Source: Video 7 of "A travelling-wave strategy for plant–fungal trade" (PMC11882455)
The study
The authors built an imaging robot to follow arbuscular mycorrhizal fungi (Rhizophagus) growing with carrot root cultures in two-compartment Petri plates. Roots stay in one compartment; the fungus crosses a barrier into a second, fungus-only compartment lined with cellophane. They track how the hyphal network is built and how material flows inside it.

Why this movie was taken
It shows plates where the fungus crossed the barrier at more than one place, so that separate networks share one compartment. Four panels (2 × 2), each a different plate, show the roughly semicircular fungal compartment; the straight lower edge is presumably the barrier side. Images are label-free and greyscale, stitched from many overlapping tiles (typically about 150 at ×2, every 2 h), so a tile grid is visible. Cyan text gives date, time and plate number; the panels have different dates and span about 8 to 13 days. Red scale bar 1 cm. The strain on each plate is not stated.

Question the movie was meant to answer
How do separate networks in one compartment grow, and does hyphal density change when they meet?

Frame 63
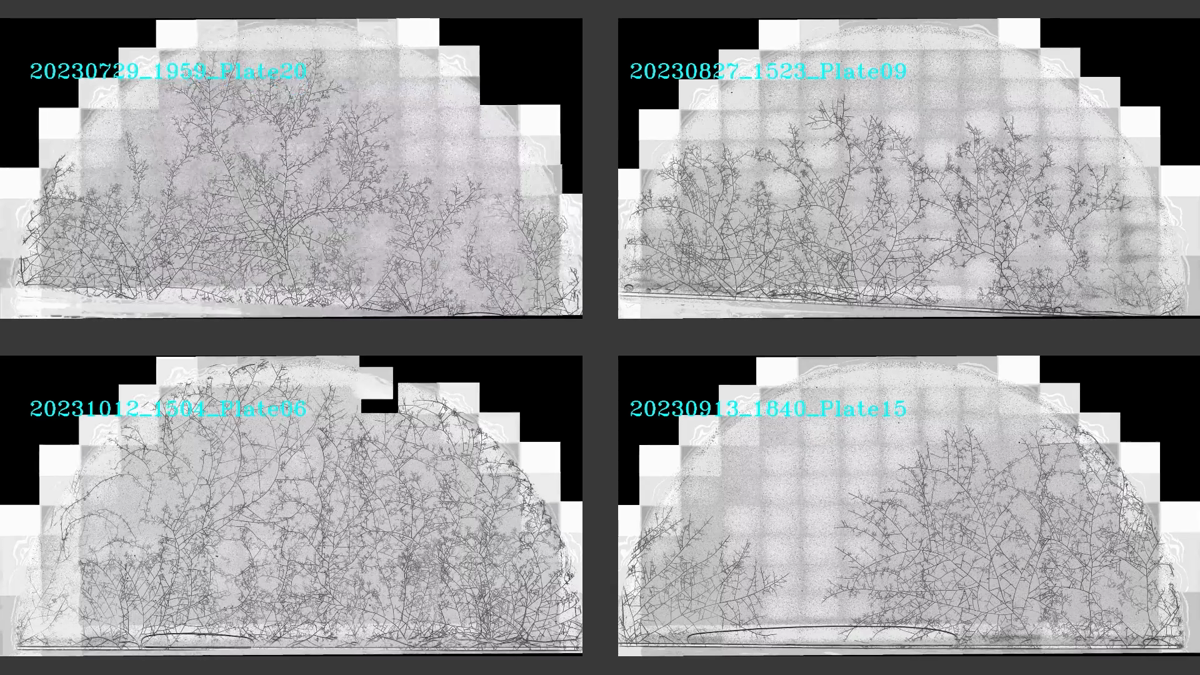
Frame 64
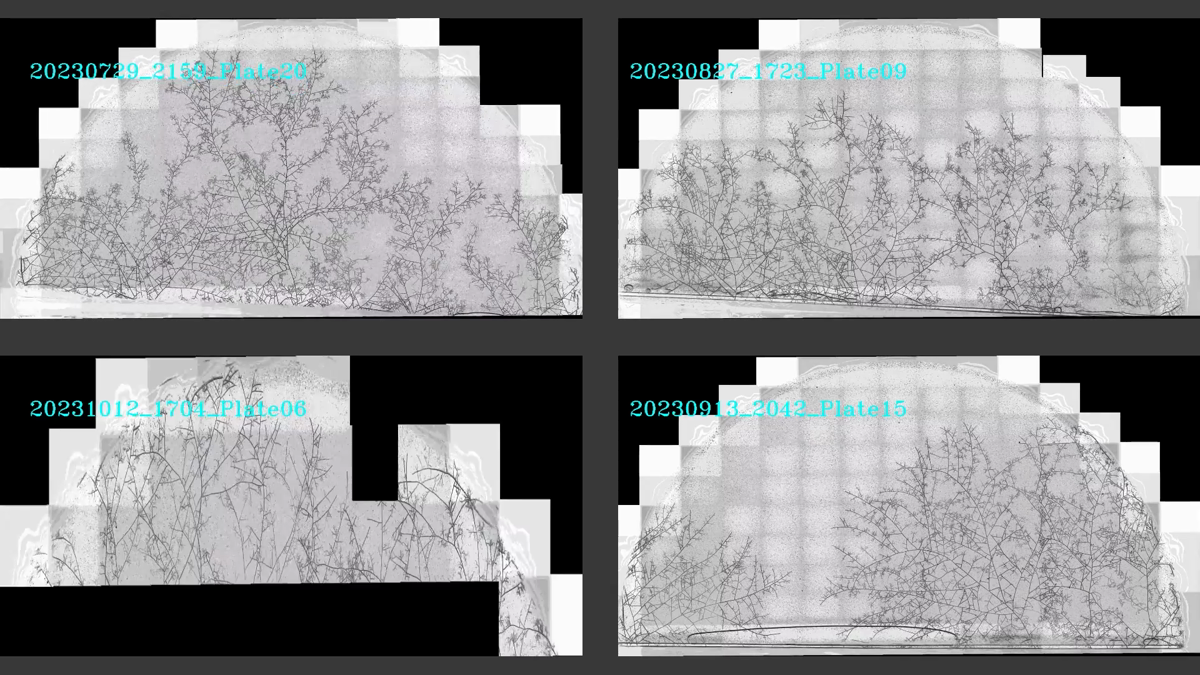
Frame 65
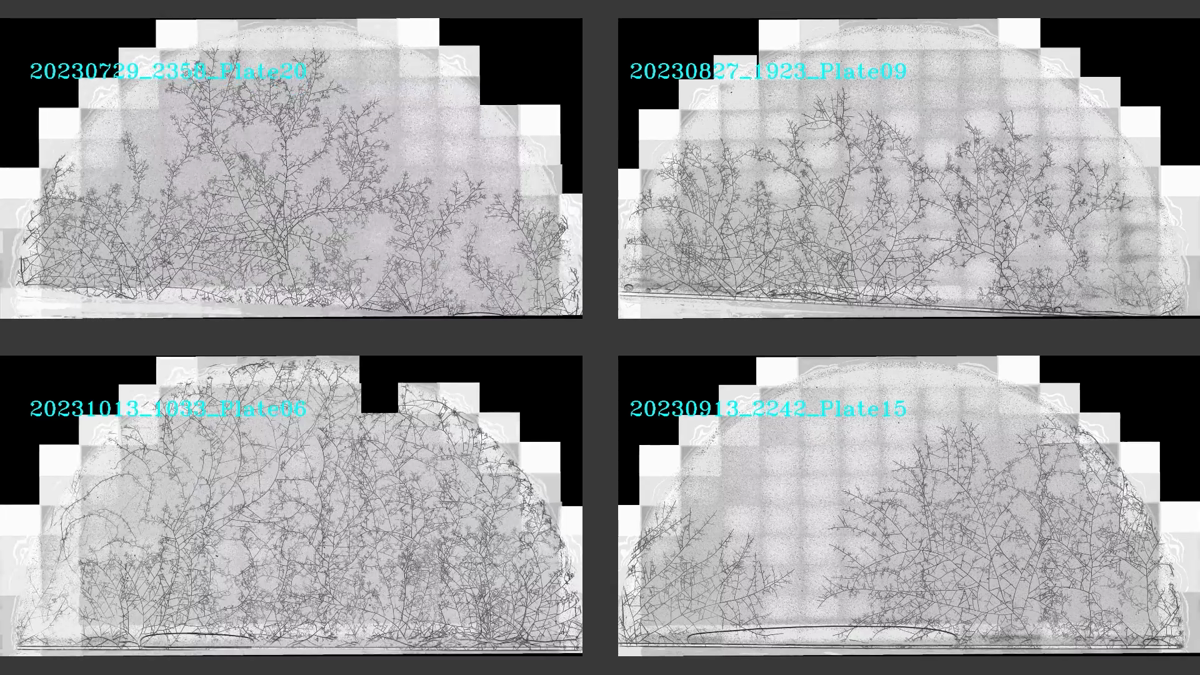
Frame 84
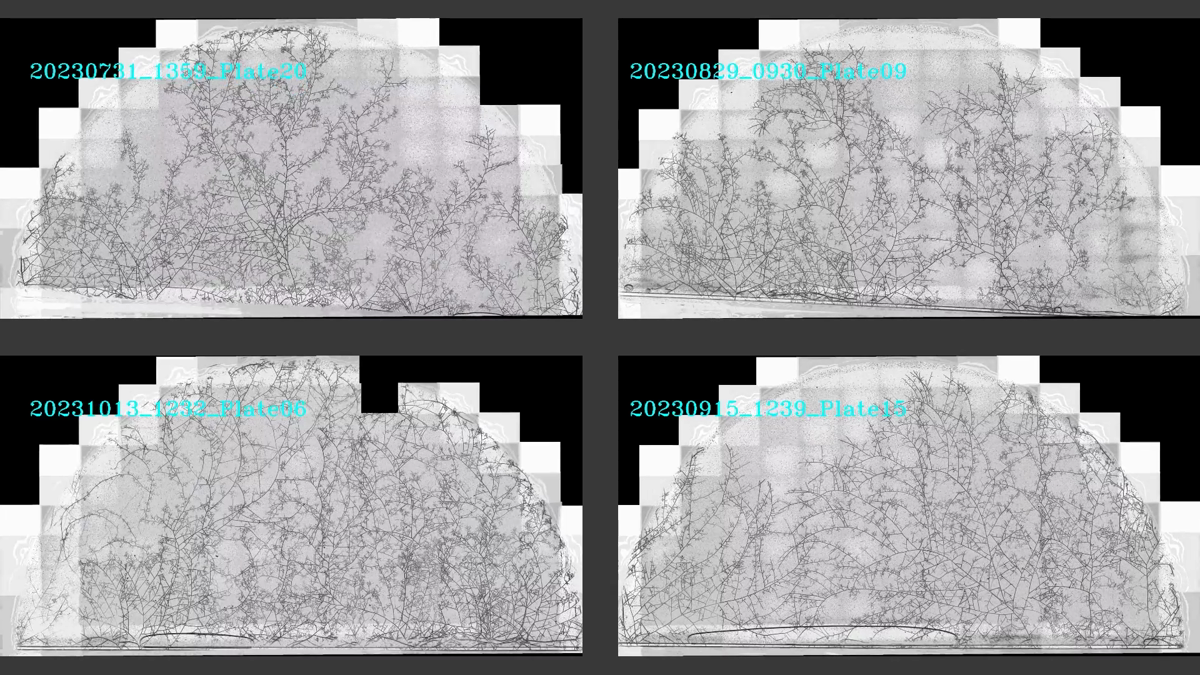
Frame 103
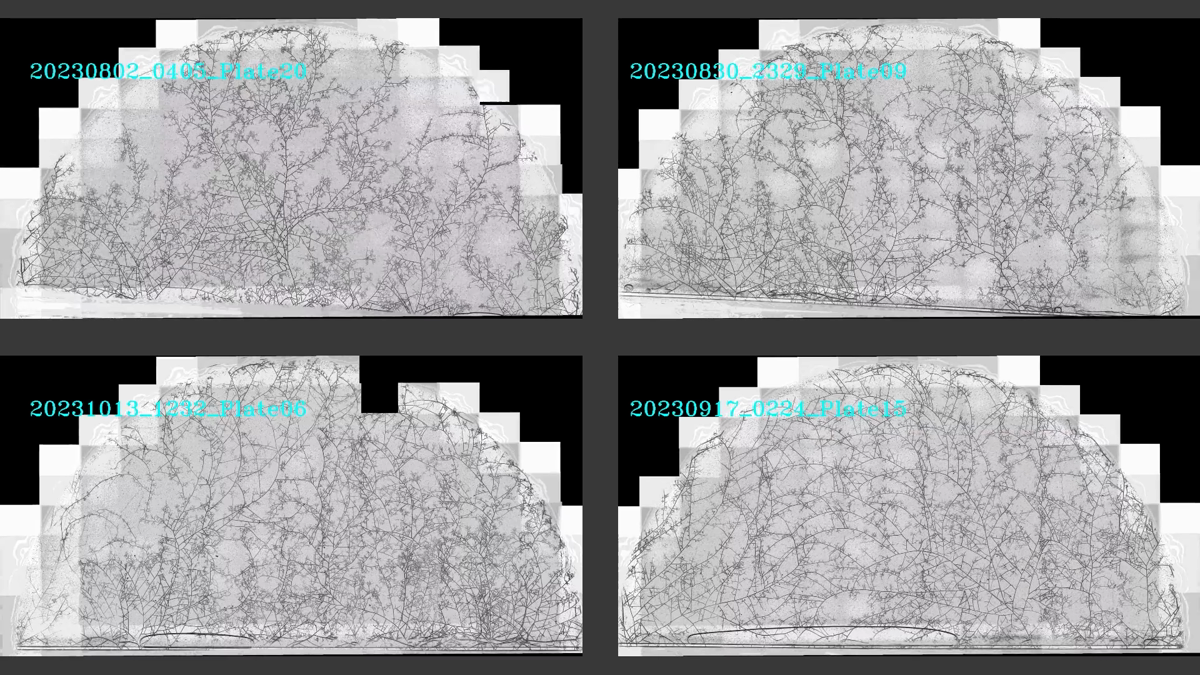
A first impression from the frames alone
The seam keeps filling after contact, then stops at the density of its flanks. Seen: facing fronts approach without slowing, meet around frames 69-73, close the wedge toward the rim by about frame 103, and then show neither a ridge nor a bare strip. The summary's traces put the seam at flank level about two and a half days after contact and flat for about three days. Inference: branching appears to read total local hyphal density, or the resource it depletes, without regard to which colony made the hyphae. If so, two networks share one carrying capacity instead of adding their densities.

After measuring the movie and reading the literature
Merging fungal networks show no doubled seam density
On all four plates in this movie, the line where two mycorrhizal networks meet fills to about the density of ordinary one-colony areas and does not double, as the source paper already reports for the same plates; why it stops there is not tested by the images.

What could not be tested comes first. The movie does not resolve single tips, branches or fusions at the seam, and the strain is not stated, so neither the cause nor 'whichever colony made the hyphae' is established here.

What is seen is simple. On Plate15 a large and a small network first touch near frame 69 and close the wedge near frame 101. The seam then stays near the density of one-colony tissue to frame 142. At equal local age its ink is 1.07–1.15 times that of one-colony blocks from 10 to 100 h, inside the spread of 14 false seams placed in one-colony tissue, 0.78–1.41. A mirrored overlay raises the same measure 1.8-fold, so doubling would show. It is absent in 4 of 4 panels: Plate20 is near 1, Plate06 is 1.00 at frame 67, and Plate09 is 0.92–0.96 in ink. The method cannot exclude differences of 10–30%.

Some results go against the first reading. Plate09 is low by skeleton length, 0.80–0.82 from 10 to 60 h, beside long-lived gaps. The two and a half days of filling is the wedge closing; each spot is within about 10% of its final density 10–20 h after arrival. Growth does not quite stop: ink rises about 9% more by 100 h, at the seam and elsewhere alike. The right front slows in its last 3 mm in one row band. A dense bundle lies beside the Plate15 seam, but it forms before contact. Frames 145–150 are shifted and dimmer and were left out.

The best explanation is the authors': tips are lost on meeting any hypha, so both networks share one limit. Their tracking supports a fusion feedback, with branching set by tip density and not by filament density, which differs from the reader's idea that branching senses density. A resource limit is a serious rival. Phosphorus is nearly gone by 9 days, and a later paper finds that cutting phosphorus to a third about halves fungal carbon density.

The source paper already states that collisions gave no density increase, and Extended Data Fig. 9 plots these four panels. It averages by rings around the fronts, so the seam-level, age-matched check is a small refinement. I score the finding low: real, ordinary and published.

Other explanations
(a) Colonies ignore each other and densities add. Predicts about 2× where they overlap; my independent-colony simulation gave 6.9–7.0 against 3.5–3.6. Against: highest upper bound 1.41 at +10 h or later (Plate06, 4 blocks), 1.43 at arrival (Plate20 skeleton). About 2%.
(b) Shared resource or trade limit as the main cause. For: phosphorus in the fungal compartment is nearly gone by 9 days (Extended Data Fig. 5), and lower phosphorus lowers density. Against: density was unchanged with different roots or myristate, and the late Plate15 seam reaches the density of earlier tissue. These images cannot separate it from tip loss. About 25%.
(c) Avoidance or arrest before contact. For: Plate09 skeleton 0.80–0.82 at +10 to +60 h and late slowing of the Plate15 right front. Against: Plate09 ink is not different, its seam borders long-lived gaps, and Plates 15, 20 and 06 show no lasting strip. About 5%.
(d) A modest ridge from tips crossing. My version of the authors' model gave 1.37× with directed tips and 1.00× with diffusive tips (illustrative). Plate15 cannot exclude it (false-seam range reaches 1.41); ink upper bounds from +10 h are at most 1.24 on Plates 09 and 20 and 1.14 on Plate06 apart from the 4-block value. About 3%.
(e) False plateau from display resolution: rejected as the cause of a missing doubling by the overlay control; faint late hyphae may be missed.
(f) Stitching: explains the drop after frame 144 only.

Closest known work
Nearest: PMC11882455 (source, opened), same plates, same result and explanation, averaged by ring. What is left as new is only a seam-resolved, age-matched check on the four panels. PMC12891005 (opened, searched passages): same wave model; shows density depends on phosphorus supply; no collision in the passages found. PMC9938072 (opened): same-strain R. irregularis networks from two compartments intersect and anastomose; endpoint counts, no seam density in the passages read. PMC5610190 (opened): branching-and-annihilating tips leave constant duct density in mammary gland; same principle, other organism. PMC12712441 (review, opened): repeats the travelling-wave result; no seam density in the passages read.

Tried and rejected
A low-threshold skeleton picked up tile edges in empty frames; fronts were traced with a higher threshold (empty region at most 0.24% ink). Gap length by row profile failed for the same reason and was replaced by arrival maps. Line fits to front speed were too jumpy, so positions were listed. The dense bundle left of the Plate15 seam as a contact ridge: rejected, it starts before contact. Plate06 was first left out because of blank and near-unchanging frames, then measured to frame 67. Neighbouring blocks are not independent, so block intervals are probably too narrow; the false-seam null was added for this.

